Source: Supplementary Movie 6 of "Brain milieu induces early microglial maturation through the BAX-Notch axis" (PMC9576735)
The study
The authors examine how the environment of the embryonic brain, including neurons and their calcium activity, influences the maturation of microglia, the resident macrophages of the brain.

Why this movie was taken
It compares spontaneous neuronal calcium signals in control larvae and in larvae given one of two calcium channel inhibitors. All are 3 days post-fertilization Tg(HuC:GCaMP6s) zebrafish, in which neurons express the calcium indicator GCaMP6s (green, brighter when calcium rises). Three panels, left to right: DMSO (control), nemadipine, nilvadipine. The Methods give 10 μM nemadipine-A or 40 μM nilvadipine, from 2.5 days, for 12 h. Each panel shows the optic tectum region of one side, in a single confocal plane about 30 μm deep. One frame every 5 s for 16 min 35 s; the printed clock appears to be h:min:s. The first usable frame reads 00:14:55, so it is unsure whether the clock runs continuously from zero in this file. Scale bar 20 μm.

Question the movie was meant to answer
How do the calcium signals of neurons compare between the control and each of the two drug treatments?

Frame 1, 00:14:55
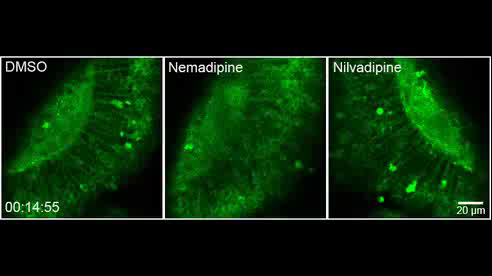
The optic tectum processes vision in the larval brain. Its neurons keep their cell bodies in a deep layer and send neurites into the neuropil, a synapse-rich zone where they meet axons from the retina. In the control and nilvadipine larvae the neuropil is a bright crescent, with thin neurites running between it and the darker cell-body layer. At this age tectal neurons are known to fire spontaneously. Depolarization opens voltage-gated calcium channels, and GCaMP6s brightens for a second or more as calcium rises. Nemadipine and nilvadipine are dihydropyridines, which mainly block L-type channels, so the movie asks how much of this signalling survives about 12 h of treatment. By affecting neuronal activity, the drugs could also change cues that reach microglia.

In this frame, several control cell bodies and one spot in the neuropil stand out, probably from high calcium. The nemadipine tectum has few bright spots, including one near its outer edge, and a poorly defined neuropil, which may partly reflect a different plane. Nilvadipine has not silenced the reporter: its neuropil and several cell bodies are bright. One frame cannot separate firing neurons from cells with persistently high calcium, strong reporter expression or damage, so only changes over time will show activity.

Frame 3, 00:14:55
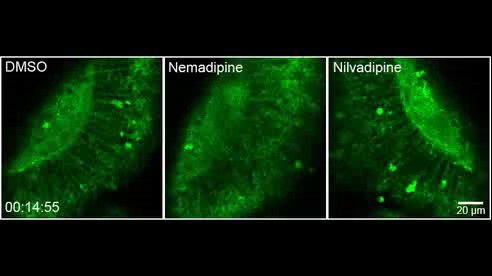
No neuron in any of the three larvae visibly changes its calcium signal. The clock still reads 00:14:55, so this is most likely the same time point shown again. The steady GCaMP6s signal therefore can't be taken as silence in any tectum, as a drug effect, or as proof that the bright cell bodies hold persistently high calcium.

The real test comes when the clock advances. GCaMP6s is known to fade over roughly one to a few seconds after a brief burst of firing, so with 5 s between images a short calcium transient would probably brighten a neuron in only one or two frames, and some would be missed. A cell that stays bright over many time points would more likely be firing repeatedly, expressing a lot of reporter, or failing to clear its calcium, as stressed or dying neurons can.

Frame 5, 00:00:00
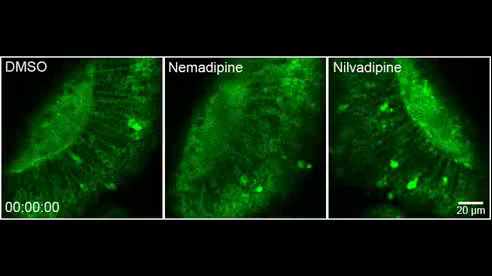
The recording really begins here, at clock zero, so the 00:14:55 images I described first probably show the tecta about 15 minutes later and should be read as the later state. Taken in that order, different control cells are bright at the two times: a tight group in the cell-body layer at the start, other cell bodies and the neuropil spot later. The gap is too long to show individual transients, so this turnover could be activity or slow gain and loss of calcium. The brightest cells of the group are filled, without the dark nucleus that cytoplasmic GCaMP6s usually leaves. In injured mouse slices, such GCaMP-filled neurons are overloaded with calcium and take no part in network activity (PMC11232372), so damage is as likely as firing.

The nemadipine tectum also has bright cells at the start. One is ring-shaped; its compact, filled neighbour lies beside speckles and could be active or a dying cell. Both are inconspicuous later, when the outer-edge spot is bright instead.

In the nilvadipine larva, the largest bright cell and at least two others stand out at both times, suggesting sustained calcium, strong expression or damage, although repeated firing remains possible. Drug effects on firing rate cannot yet be judged.

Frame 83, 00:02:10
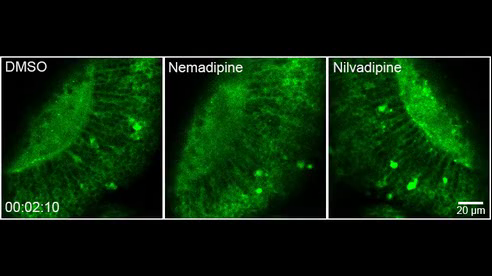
Individual control neurons are now raising and lowering their calcium, as expected of spontaneous tectal activity. One outside the neuropil lights up at 0:25 as a ring around its nucleus, stays bright to about 1:15 and is dark by 1:25. Its signal outlasts a brief burst, so it probably fired repeatedly or had a prolonged calcium rise. A neuron touching the neuropil border pulses instead: it brightens for about 10 to 20 s at 0:35, 1:10 and 1:50, with a weaker rise at 2:10. That suggests repeated bursting, driven by its own pacemaking currents or by recurring input. A third neuron near the border lights up at 1:55 and is still bright at 2:10. These separate timings suggest single-cell events rather than a tectum-wide wave.

In the nemadipine larva, the ring-shaped neuron fades over about a minute and a half, and a different cell starts to brighten at 1:50. The compact cell stays bright, but the speckles beside it disappear and are weak evidence of dying.

In nilvadipine, the brightest cells persist. Two others dim smoothly over these two minutes and one slowly brightens, drifts too slow to be bursts. The control's bright group also persists, so sustained brightness isn't specific to drug treatment.

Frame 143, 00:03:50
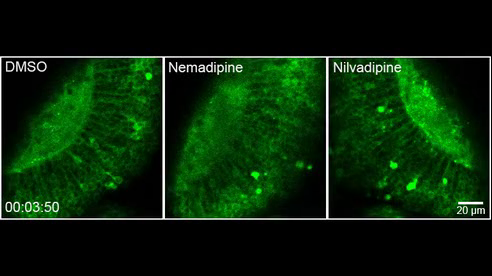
Control neurons keep producing brief, separate calcium rises, and some fire more than once. A ring-shaped cell deep in the cell-body layer flickers at 2:45, peaks at 3:10 together with its neurite, which points toward the neuropil, dims by 3:35 and brightens weakly again at 3:50. Calcium rising in soma and neurite together suggests whole-cell depolarization, probably with entry through voltage-gated channels. The pulsing border neuron lights again at 2:55 and 3:25, while the neighbour that was bright at 2:10 fades before 3:15 and then recovers.

A different event occurs at the far side of the cell-body layer from the neuropil. A small round body, faintly visible for over a minute, jumps in brightness within 5 s at 3:50. It is filled rather than ring-shaped. A step this fast fits sudden calcium entry, but one image can't separate a burst from overload, or from a body moving into the plane.

In the nemadipine larva, the upper cell of the bright pair rises from 1:50 to about 2:35 and stays high. This slow, sustained rise in a filled cell could be repeated firing or calcium overload. The brightest nilvadipine cells persist without a clear transient. So far, repeated on-off signalling is clearest in the control, but one plane per larva can't establish a drug effect.

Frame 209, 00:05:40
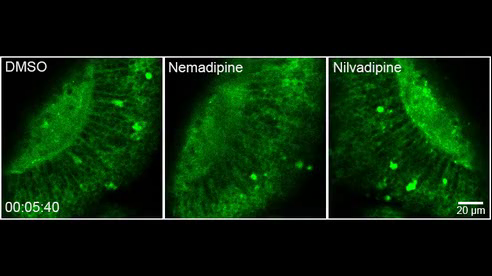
The control neuropil now flickers, and a neuron outside it fires in the same images. Its synaptic zone brightens diffusely by about 4 to 5% at 5:15 and 5:40, and each time a neuron in the cell-body layer lights up. Retinal waves are known to reach the tectal neuropil in larvae of about this age (PMC5025778), so retinal axons may drive both, but dendrites of tectal neurons could give the same signal.

Other control neurons keep their own schedules. The deep ring-shaped cell and its neurite lose their signal by 4:10 and return weakly at 4:50. The border neuron pulses at 4:05, 4:50 and 5:20, and its neighbour is bright again from 4:35. A neurite-bearing cell lights up by about 5:10 and stays bright, which fits repeated firing. A cell-sized spot in the neuropil brightens gradually over more than a minute. The round body that jumped at 3:50 stays near its peak throughout, too long for a burst and probably calcium overload in a damaged cell.

In the nemadipine larva, the lower bright cell loses almost all its signal in about 40 s after 4:55, and the upper one dims over about a minute. Calcium recovery, leakage from a failing cell or a local depth change could explain this. Nilvadipine's bright cells persist without clear transients.

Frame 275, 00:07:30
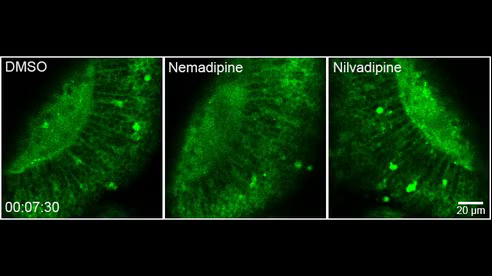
Control signalling again involves the neuropil as well as single cells. The neuropil brightens diffusely by about 4.5% at 6:20 to 6:25, as if many axons or dendrites were briefly active together. Nearby, one neuron lights at 6:00, and the border neuron pulses at 6:15, 6:45 and 7:15, continuing its recurrent bursts. The slowly loading spot in the neuropil stays bright, mostly as a filled body. It could be a soma with sustained calcium, but its identity is uncertain. The round body that jumped at 3:50 remains bright for most of this interval and has begun to fade by 7:30.

In the nemadipine larva, the old pair doesn't recover. While the upper cell is still fading, a third filled body lights up between the two former sites at 6:15, reaches nearly full brightness within 10 s, and has lost half its rise by 7:30. Sudden calcium entry would explain the fast start, and slow clearance or leakage the decline. Three neighbouring filled bodies that brighten and fade in turn fit local stress or death at least as well as firing, though a body shifting through the plane is possible.

Nilvadipine's bright cells show no clear transient.

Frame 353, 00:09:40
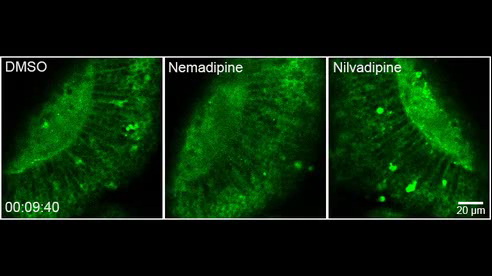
A control neuron appears to be dying by apoptosis. One cell of the persistently bright group is round and compact until 7:50, becomes notched and elongated by 8:05 to 8:15, and separates into a cluster of small, bright bodies by 8:55 to 9:40. HuC neurons are normally postmitotic, and several fragments argue against division. GCaMP6s probably stays bright because calcium is high or the reporter is concentrated in shrunken cytoplasm. Apoptosis is known to be frequent in the tectum at 3 days, where dying neurons surround each microglial cell (PMC9674339), but microglia are unlabelled here. The round body that jumped at 3:50 instead fades gradually, without fragmenting.

Living control neurons still signal: one near the neuropil is bright from 7:40 to 8:00, the border neuron pulses at 7:55 and 8:25, and the neurite of the steadily bright cell lights for a single image at 8:15.

In the nemadipine larva, the body that lit at 6:15 sinks to near background by about 8:15. Nilvadipine's bright cells largely persist, but the tissue beside one of them, probably a short process, brightens at 7:45 to 8:00 and is dark by 8:05, the clearest brief event in this larva. A spot at the neuropil edge also brightens and stays bright. Compact bright cells are thus poor measures of firing in any larva.

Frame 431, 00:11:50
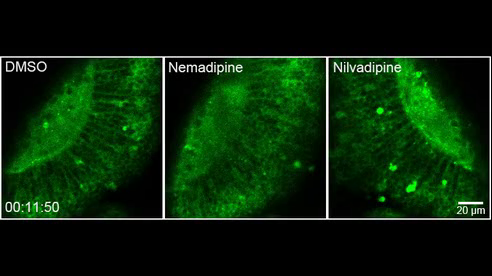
The apoptotic-looking control neuron is now disappearing piece by piece, which strengthens the case for death. Its cluster of bright bodies is intact at 10:00, reduced by 10:15 to 10:25, and down to one main rounded body from 10:45. A dark gap about 12 µm across lies beside the pieces and could hold a cell without the reporter, such as a microglial cell. Engulfment would remove pieces in turn, and acidic phagosomes would quench the GFP-based GCaMP6s. Rupture or drift out of the plane would look similar. The other round body, which jumped at 3:50, is gone by about 10:30 without visible fragments.

Living control neurons keep signalling. Two neurons outside the neuropil light almost together, one briefly at 10:10 and its neighbour from 10:15 to 10:50. The border neuron pulses more strongly at 11:15. The neurite-bearing cell stays bright until about 10:30, dips by 11:35 and begins to recover, while a cell nearer the neuropil peaks around 11:00. The longer rises suggest repeated firing.

In the nemadipine larva, a spot at the outer side of the neuropil has been climbing slowly since about 7:00 and now brightens faster. A rise over several minutes fits calcium loading better than burst firing. Nilvadipine's bright cells still show no clear transient.

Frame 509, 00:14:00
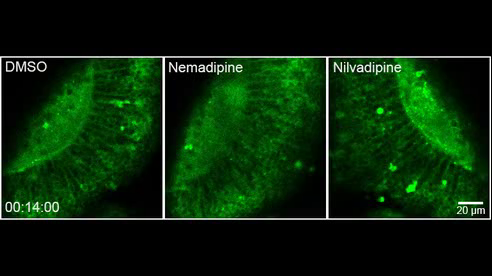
A patch of control neuropil fires synchronously and two neurons join it. At 11:55 the neuropil brightens for one image, by about 13% across the sampled area, and is nearly back to baseline at 12:00. Two neurons just outside it light up in that same image, stay bright for about half a minute as rings, and are dark by 12:30 to 12:35. Near-simultaneous onset fits shared synaptic input better than chance overlap. Retinal waves reach the zebrafish tectum at about this age (PMC5025778), while spontaneous tectal assemblies also form without the eyes (PMC6021757). The movie can't tell these sources apart, and 5 s sampling hides any spread.

The border neuron pulses again at 12:25, 12:45 and 13:35, so its ring at 13:40 is one of a long series. The neurite-bearing cell brightens and holds a plateau from about 13:15, probably through repeated firing. The last rounded body of the apoptotic-looking cell persists almost in place and dims slightly, so its clearance is incomplete.

In the nemadipine larva, the spot at the outer side of the neuropil rises to a plateau by about 13:15, as expected of calcium loading or sustained activity. Nilvadipine's bright cells remain steady. Neither drug-treated neuropil flashes, consistent with reduced signalling, but each is one larva in one plane.

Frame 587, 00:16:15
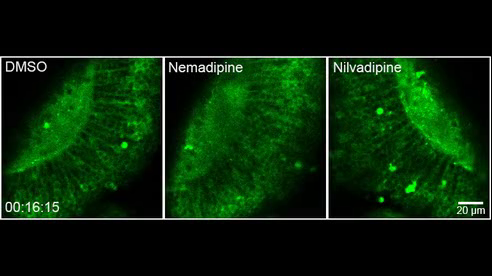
Another control cell may be starting to die as the fragmented one's remains vanish. A faint, irregular spot deep in the cell-body layer becomes a bright crescent by 14:30 and a compact ball by 15:00, then stays bright to 16:15. Steady signal, rounding and no dark nucleus fit calcium overload and shrinkage better than firing, although a rounded body moving into the plane would look similar. The last body of the fragmented cell, almost still for minutes, shifts about 3 µm between 14:30 and 14:55, toward the new ball, then dims until it is barely detectable. A microglial phagosome carrying it would explain the sudden movement and fading; passive drift out of the plane could too.

Living control neurons still signal together. One of the pair that fired at 11:55 lights at 15:15 and the other at 15:40. At 15:50 the neuropil flashes for one image, by about 6%, while both are bright, and they have largely faded by 16:15. Their recurrent pairing supports shared input. The border neuron also keeps pulsing, and the neurite-bearing cell ends its plateau after about 15:15, as expected when firing stops.

In the nemadipine larva, the neuropil-edge spot holds its plateau, so calcium loading has not visibly reversed. Nilvadipine's bright cells largely persist. Neither drug-treated neuropil flashes.

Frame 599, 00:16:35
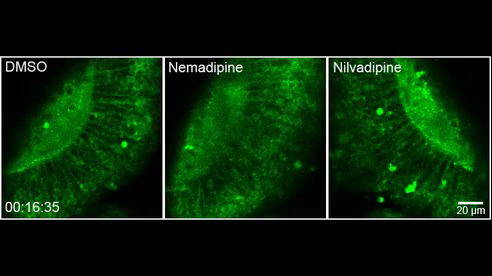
Control neurons keep signalling to the end of the recording, though only weakly over these 20 s. One of the two neurons that fired together brightens at 16:20 to 16:25 and is dimming by 16:30, when the pulsing border neuron lights up again. Its brief rises have recurred every 20 to 55 s through most of the movie, which fits repeated bursting. A neurite segment reaching toward the neuropil remains faintly visible; a slight shift of this thin process in the plane could alter its brightness as much as calcium does. The compact control ball stays round and bright without fragmenting, so its death remains a guess.

Neither drug-treated tectum shows a clear new transient: nemadipine's neuropil-edge spot and nilvadipine's bright cells persist. Overall, brief single-cell rises and neuropil flashes belong mainly to the control. Nemadipine shows mostly slow changes in filled bodies, which may be stress rather than surviving activity, and nilvadipine mostly steady brightness with one clear brief local event. This fits L-type channels supporting spontaneous tectal signalling, but one plane per larva cannot establish it, and microglial responses weren't imaged.

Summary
Tectal neurons fire spontaneously at this age, and depolarization opens voltage-gated channels that admit calcium, which GCaMP6s reports. In the control, scattered neurons brightened on separate schedules: one as a ring from 0:25 to about 1:15, a deep cell with its neurite at 3:10 and again at 3:50, and one at the neuropil border in brief pulses every 20 to 55 s through most of the movie. The neuropil also flashed diffusely, at 5:15, 5:40, 6:20, most strongly at 11:55 (about 13%) and again at 15:50. At 11:55 two neurons outside it lit in the same image, suggesting shared input. One persistently bright cell fragmented by 8:55 to 9:40 and was barely detectable by 16:15, as expected of apoptosis and clearance. Other round, filled bodies jumped in brightness at 3:50 and formed by 15:00.

In the nemadipine larva, three neighbouring filled bodies brightened and faded at different times over the first 8 min, and a spot at the outer side of the neuropil climbed from about 7:00 to a plateau near 13:15. Nilvadipine's brightest cells persisted, with slow drifts and one clear brief local rise at 7:45 to 8:00.

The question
The movie answers partly. Under one rule for rises lasting 40 s or less, the control gave 61, nemadipine 7 and nilvadipine 9. About 40 of the control's came from three neurons, a few of its others came from a fading round body, and several drug counts were changes in bright bodies rather than clear neuronal transients. The control neuropil flashed repeatedly; neither drug-treated neuropil did by the same measure. This fits reduced brief and synchronous signalling under both drugs, with L-type channels as the likely target. However, it is one plane in one larva per condition, the nemadipine plane may differ, and 5 s sampling misses short events. Steadily bright, filled cells would mislead a simple brightness measure: in injured mouse slices such cells are calcium-overloaded and inactive (PMC11232372). Microglial effects weren't imaged.

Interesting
First, control neuropil flashes coincided with firing of nearby neurons (5:15, 5:40, 11:55, 15:50). Retinal waves reach the zebrafish tectum at about 2.5 to 3.5 days (PMC5025778), so the drugs might act on retinal or tectal activity, or both. I am confident of the coincidence at 11:55 but unsure of its source. Faster imaging of retina and tectum, with and without the eyes, would test this.

Second, a control neuron fragmented and its pieces vanished within about 9 min, beside a dark gap about 12 µm wide. Its last body then shifted about 3 µm in 25 s toward a newly rounded bright cell. A microglial cell carrying the remains could explain this, linking neuronal death to microglial maturation. I am fairly confident of apoptosis but unsure of engulfment. Labelled microglia with a caspase reporter, in stacks, would test both.

Third, filled round bodies differ in fate: one jumped within 5 s at 3:50 and faded by about 10:30 without fragmenting, one fragmented, and one persisted from 15:00. In the paper's Supplementary Movie 4, one such ball carries annexin V while another compact bright cell does not, so brightness alone doesn't prove death. Nemadipine's filled bodies, one lighting within 10 s at 6:15, may belong to the same class, so they are weak evidence of surviving signalling. A calcium-independent reporter and a death marker would separate these.

